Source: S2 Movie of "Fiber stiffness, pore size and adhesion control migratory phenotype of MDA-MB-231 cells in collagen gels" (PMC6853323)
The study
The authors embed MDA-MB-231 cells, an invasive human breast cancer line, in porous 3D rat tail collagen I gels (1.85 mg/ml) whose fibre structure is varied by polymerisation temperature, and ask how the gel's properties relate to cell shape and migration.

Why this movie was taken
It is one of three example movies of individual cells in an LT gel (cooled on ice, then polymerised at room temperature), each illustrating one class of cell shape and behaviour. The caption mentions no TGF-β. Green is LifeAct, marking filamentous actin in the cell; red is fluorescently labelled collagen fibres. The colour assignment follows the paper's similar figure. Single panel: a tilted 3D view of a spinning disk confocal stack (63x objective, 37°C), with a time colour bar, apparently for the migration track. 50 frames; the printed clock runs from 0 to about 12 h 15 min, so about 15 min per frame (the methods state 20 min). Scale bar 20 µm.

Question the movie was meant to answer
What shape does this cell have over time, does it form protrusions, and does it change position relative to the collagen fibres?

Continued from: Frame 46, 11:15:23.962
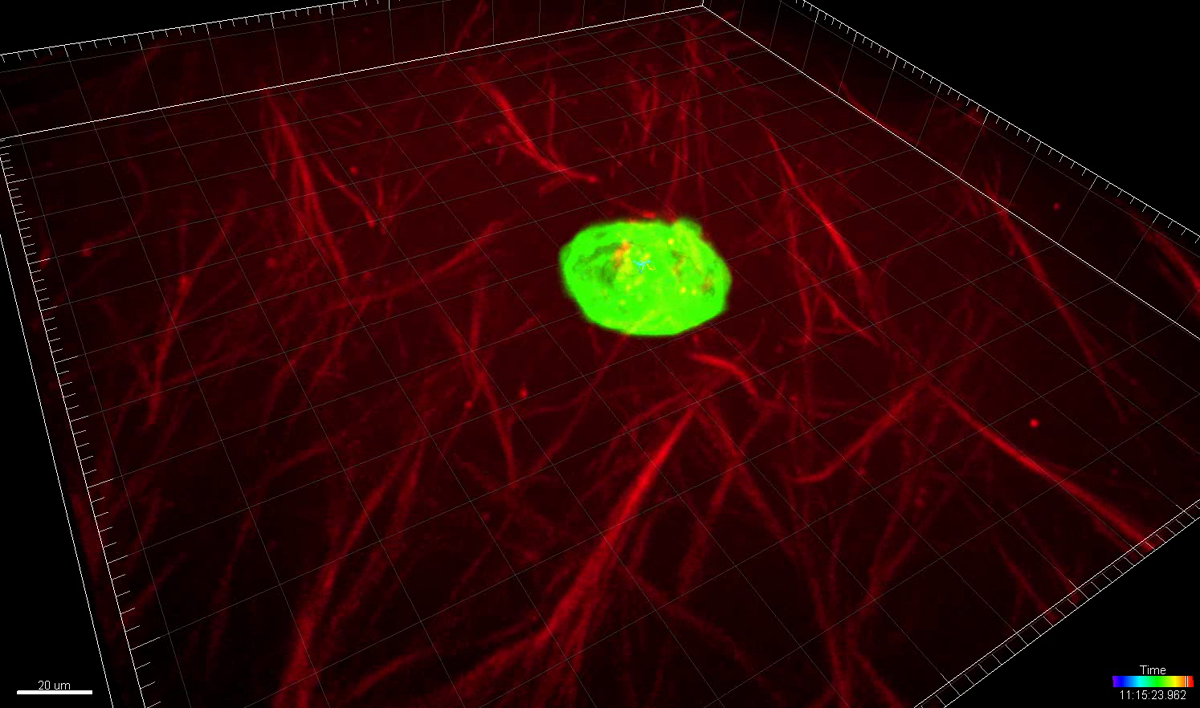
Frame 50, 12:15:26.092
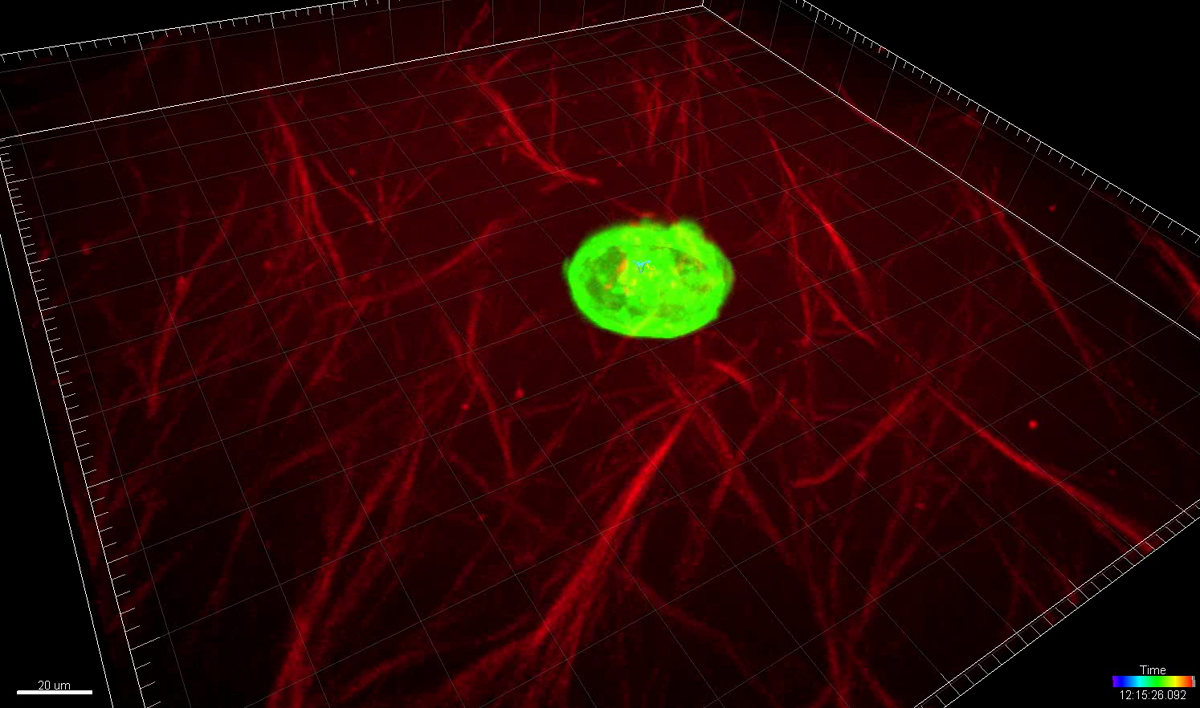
The cell ends the recording much as it began: rounded, without a lasting front, and between the same bundles. The small upper bump persists through the whole interval, having been present since about 9:00. That is too long for a single bleb, so it is probably a small actin-supported protrusion or a site of repeated blebbing. Its place beside a fibre that runs over the cell edge makes a local anchor possible, but it neither lengthens nor carries the body forward. Faint bulges on both flanks at 12:15 fit continued cortical activity.

Inside, the LifeAct-poor, presumably nuclear region becomes broader and clearer by 12:15, probably because overlying actin thins or the nucleus shifts. The puncta beside it fade further, to less than a third of their strength at 7:30, while the fibres outside dim by only about a tenth. The cell has therefore probably degraded, quenched or expelled much of what they held.

Between 11:30 and 11:45 the curved bundle loses its visible near end while another fibre appears nearby. A change in imaged depth could cause this, so it is not good evidence of pulling or degradation.

Over 12 hours the track remains tightly clustered: cortical remodelling continued, but without effective migration, probably for lack of stable polarity. Whether weak anchorage also contributed cannot be told, since fibres overlie the cell at several points and adhesions are unlabelled.

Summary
In collagen, actin protrusions anchored to fibres normally let myosin contraction pull a cell forward. This MDA-MB-231 cell instead kept a rounded cortex, and its actin remodelling never became sustained polarity. From 0 to 1 h it narrowed from an oval as LifeAct-rich patches changed sides, and a dense collagen-channel patch at a fibre-lined margin loosened into puncta. From about 1:15 to 6:30 LifeAct rose into a broad, nearly continuous rim and then over the interior. The cell withdrew a few micrometres from a curved bundle, which did not follow, although the bundle's near end also left view at 1:45. High cortical tension, perhaps with weak adhesion, would explain the rounding, but myosin and integrins were not labelled. From 4:15 to 12:15 the cell stayed compact. It made small bumps around 5:30–6:30, a faint lobe near 9:30, and an upper bump beside a crossing fibre at 7:45–8:00 and again from about 9:00 to the end. None extended along a fibre. Collagen-channel puncta moved within the cell, then lost most of their signal after 7:30 while the fibres dimmed little. The nearby fibres showed mainly drift, with no convincing traction.

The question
The cell is rounded to slightly oval throughout, forms no long or lasting leading protrusion, and does not migrate relative to the fibres. Its position between the same bundles at 0:00, 1:00, 6:00, 9:30 and 12:15 shows this, as does the tightly clustered track. The companion cells imaged in the same way extend and move, so such behaviour would have been visible. Small bulges at 5:30–6:30, 7:45 and 9:00–12:15 show that the surface remains active. The movie answers the question clearly for shape, long protrusions and net movement. It answers only partly for small protrusions: 15-minute sampling cannot separate blebs from ruffles, and a tilted projection could hide thin processes or movement in depth. One cell cannot show how the gel determines this behaviour.

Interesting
1. Puncta in the collagen channel gather near the presumed nucleus and then fade to less than a third of their 7:30 strength by 12:15, while the fibres dim by only about a tenth. This could be degradation of internalised collagen; breast cancer cells are known to take up collagen I and degrade it in lysosomes (PMC13358726). Puncta instead build up inside the two companion cells, which move or extend, so uptake is not special to a stationary cell. The loss is clear; its cause is uncertain, since quenching, secretion or bleaching of autofluorescence would look alike. Lysosome markers, a pH-insensitive collagen label, unlabelled-collagen controls and uptake or protease inhibitors would test this.

2. LifeAct rises across the cell while collagen does not brighten. This could mean cortical actin accumulation that stabilises rounding, or rising reporter expression or a depth change. The increase is clear, but later frames reach the top of the display range, so its final size and distribution cannot be read. Unclipped data, a volume reporter, phalloidin at matched times, and myosin or ROCK inhibition would help.

3. The one bump that lasts for hours forms, subsides and reforms at the same place, beside a fibre that runs over the cell edge, and LifeAct-positive specks appear just off that flank at 8:00–8:45 and 10:30. Fibre contact may stabilise a small protrusion without starting migration. Confidence is low, because the overlap could exist only in projection. Faster imaging, the original stack and an adhesion marker such as paxillin would test it. The cell's width of about 45 µm by the printed bar should not be read as unusual size: the companion cells also look very large by their bars, so the scale may be overstated.

